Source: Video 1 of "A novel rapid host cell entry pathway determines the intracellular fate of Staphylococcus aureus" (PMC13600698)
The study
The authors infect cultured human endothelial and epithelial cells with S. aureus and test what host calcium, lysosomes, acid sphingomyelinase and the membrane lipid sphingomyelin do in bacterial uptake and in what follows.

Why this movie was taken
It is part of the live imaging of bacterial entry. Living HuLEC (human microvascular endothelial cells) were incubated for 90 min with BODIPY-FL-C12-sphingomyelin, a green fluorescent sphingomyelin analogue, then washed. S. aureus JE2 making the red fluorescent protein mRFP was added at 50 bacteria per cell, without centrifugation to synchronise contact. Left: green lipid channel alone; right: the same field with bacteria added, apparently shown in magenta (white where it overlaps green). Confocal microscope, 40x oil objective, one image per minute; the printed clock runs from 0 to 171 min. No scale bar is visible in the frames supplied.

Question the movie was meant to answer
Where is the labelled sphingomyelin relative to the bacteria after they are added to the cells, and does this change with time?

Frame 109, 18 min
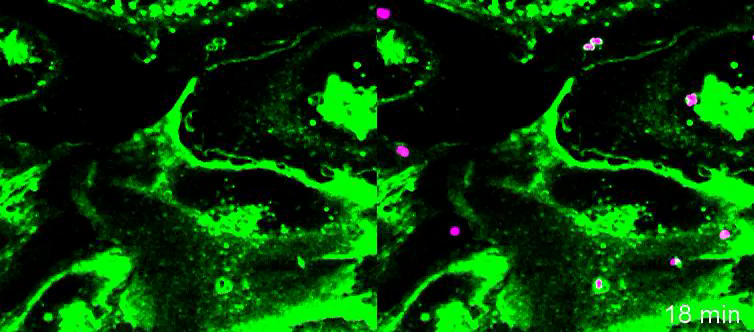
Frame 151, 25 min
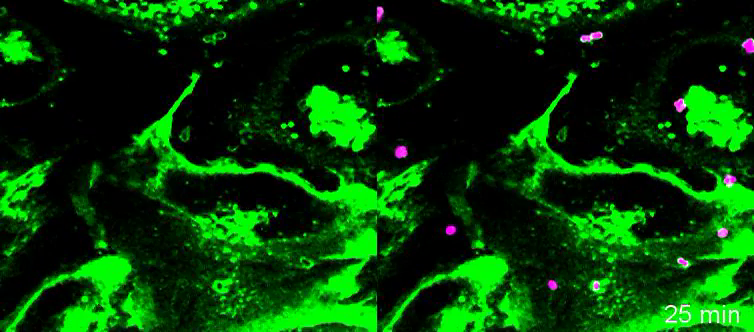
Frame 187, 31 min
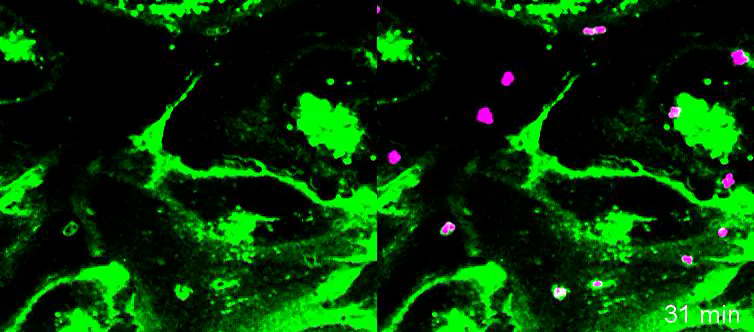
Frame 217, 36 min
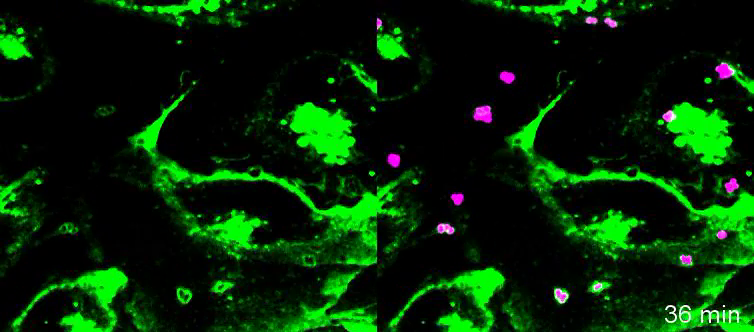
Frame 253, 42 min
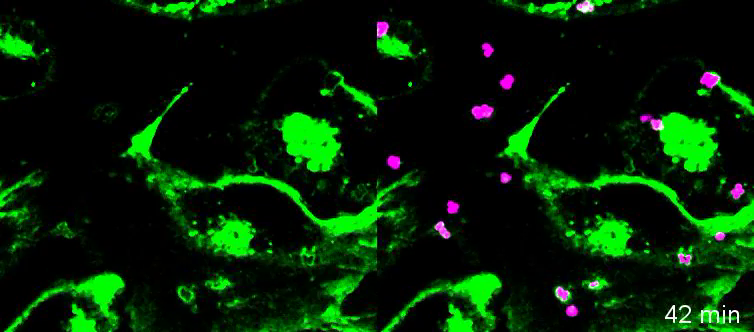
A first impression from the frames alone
Long, variable wait before wrapping, then a rim within one to three minutes. Seen: resident bacteria stay bare for about 5 to 40 min, then gain lipid on one side, lobed folds and a close rim, usually within one to three frames (for example 27-31, 42-43, 63-67 and 124-128 min). The cluster below the process base is an exception: it paused half-wrapped. Inference: a rare local trigger, not membrane movement, sets the timing. Known from other work: alpha-toxin can raise calcium and expose lysosomal membrane in these cells, so a local calcium or lysosome-exocytosis event is one candidate trigger. The one-minute interval hides the real folding speed.

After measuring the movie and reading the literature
Long bare wait, then bacteria wrapped within minutes
In one movie, thirteen staphylococci or small groups on human blood-vessel cells showed little or no lipid coat for 4 to 35 minutes after they were first seen, and eleven of them then gained most of a labelled coat within about three minutes.

The cause of the wait could not be tested. The movie has no calcium, lysosome or actin marker, no inhibitor, and one optical section per minute. What can be tested is the time course, and it broadly agrees with the first reader.

Of 36 tracks, 13 bacteria or groups showed a scorable change from bare to coated. From first detection in the plane to first visible lipid took 4 to 35 min, median 11. Lipid usually began on one side. Median rim signal was nil one minute before onset, 26% of plateau at onset, 77% a minute later and complete by two; 11 of 13 reached 80% within three minutes, and two took 4 and 6 min. Not every bacterium behaved so: one stayed bare for 81 min, the group below the cell process remained one-sided for more than 30 min, three were partial or faint, and several had lipid when first detected.

Display clipping is the main weakness. Only three of the thirteen had visibly labelled surroundings; in these the rim stayed within about a fifth of plateau of background until the step, with a small excess in the last two minutes in two. Video 2, with another probe and an unclipped background, shows a clear step in 3 of 21 tracks. Simple entry into focus is unlikely, because bacterial brightness was steady; but footprint grew beyond the control range in 5 of 13, so some change of shape or height accompanies coating.

'A rare trigger, not membrane movement' is only partly supported. One bacterium had labelled membrane pass it at about 14-22 min and was coated twenty minutes later, so passage was not sufficient there. That is one case, and it means the longest wait was not bare throughout. Others changed as a margin or process arrived. Thirteen selected events cannot identify a single-step random process. Alpha-toxin is an unlikely trigger, since the source found uptake largely independent of it; local lysosome exocytosis fits the source's biochemistry but is not seen here.

The source already describes rapid engulfment and gives one adhesion-then-uptake example, 29-31 then 37-39 min. Its figures could not be opened. Sporadic starts with rapid cup-like uptake are known in macrophages, and a possible endothelial precedent could not be opened. What remains is a modest per-bacterium measurement. The suggestion that waiting varies more than coating speed rests on 3 of 4 long-wait and 8 of 9 short-wait events, and both slow cases occurred late.

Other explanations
Rivals may act together, so the figures need not sum to one.
1. Late arrival of suitable membrane: about 35% as the main cause of waits in dark areas. For: track 29 lies off a cell margin that extends over it; tracks 15 and 22 change as a process nears. Against: track 6; tracks 4, 5, 10 and Video 2.
2. Focus or height change reveals an existing rim: about 10%. For: footprint growth above control in 5 of 13. Against: steady red brightness, growth from one side, lobed folds.
3. Slow build-up hidden by display clipping: about 20%. For: 10 of 13 lie in largely clipped surroundings; small excess just before onset in tracks 5 and 10. Against: the unclipped cases stay near background until the step.
4. Probe or image-wide brightness change: under 5%. Mean green peaks near 20 min and falls, while local onsets continue to 125 min.
5. Mixed rapid and slower entry pathways: about 30% as a contributor to the spread. The source argues for concurrent pathways; not separable here.

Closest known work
PMC13600698 (opened), nearest: same movie and cells, population kinetics and one described adhesion-then-uptake example. Left as new: per-bacterium waits and coating times for 13 events, and examples of stalled or uncoated bacteria.
PMC7948798 (opened in passages): macrophages; FcgammaR cups in 2-3 min and sporadic CR3 uptake by rapid cup-like structures from ruffles. Similar form, different cells, targets and receptors.
PMC8358437 (opened in passages): alpha-toxin raises HuLEC calcium, exposes LAMP1 and releases ASM; no single-bacterium timing.
PMC3562162 (opened in passages, which contained only references): led to Schroder 2006, PMC1679684 (FnBPA, living endothelial cells), which could not be opened and is an unchecked possible precedent.
PMC2991294 and PMC4275903: abstract openings only.

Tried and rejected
Automatic largest-step timing misdated tracks 1 and 18 and reacted to passing structures. The exponential test was uninformative and arrival time versus wait showed no clear trend (Spearman -0.42, p = 0.15). A pure-focus explanation was tested and found insufficient, but not eliminated. Tracks over the bright perinuclear mass or processes were not scored.

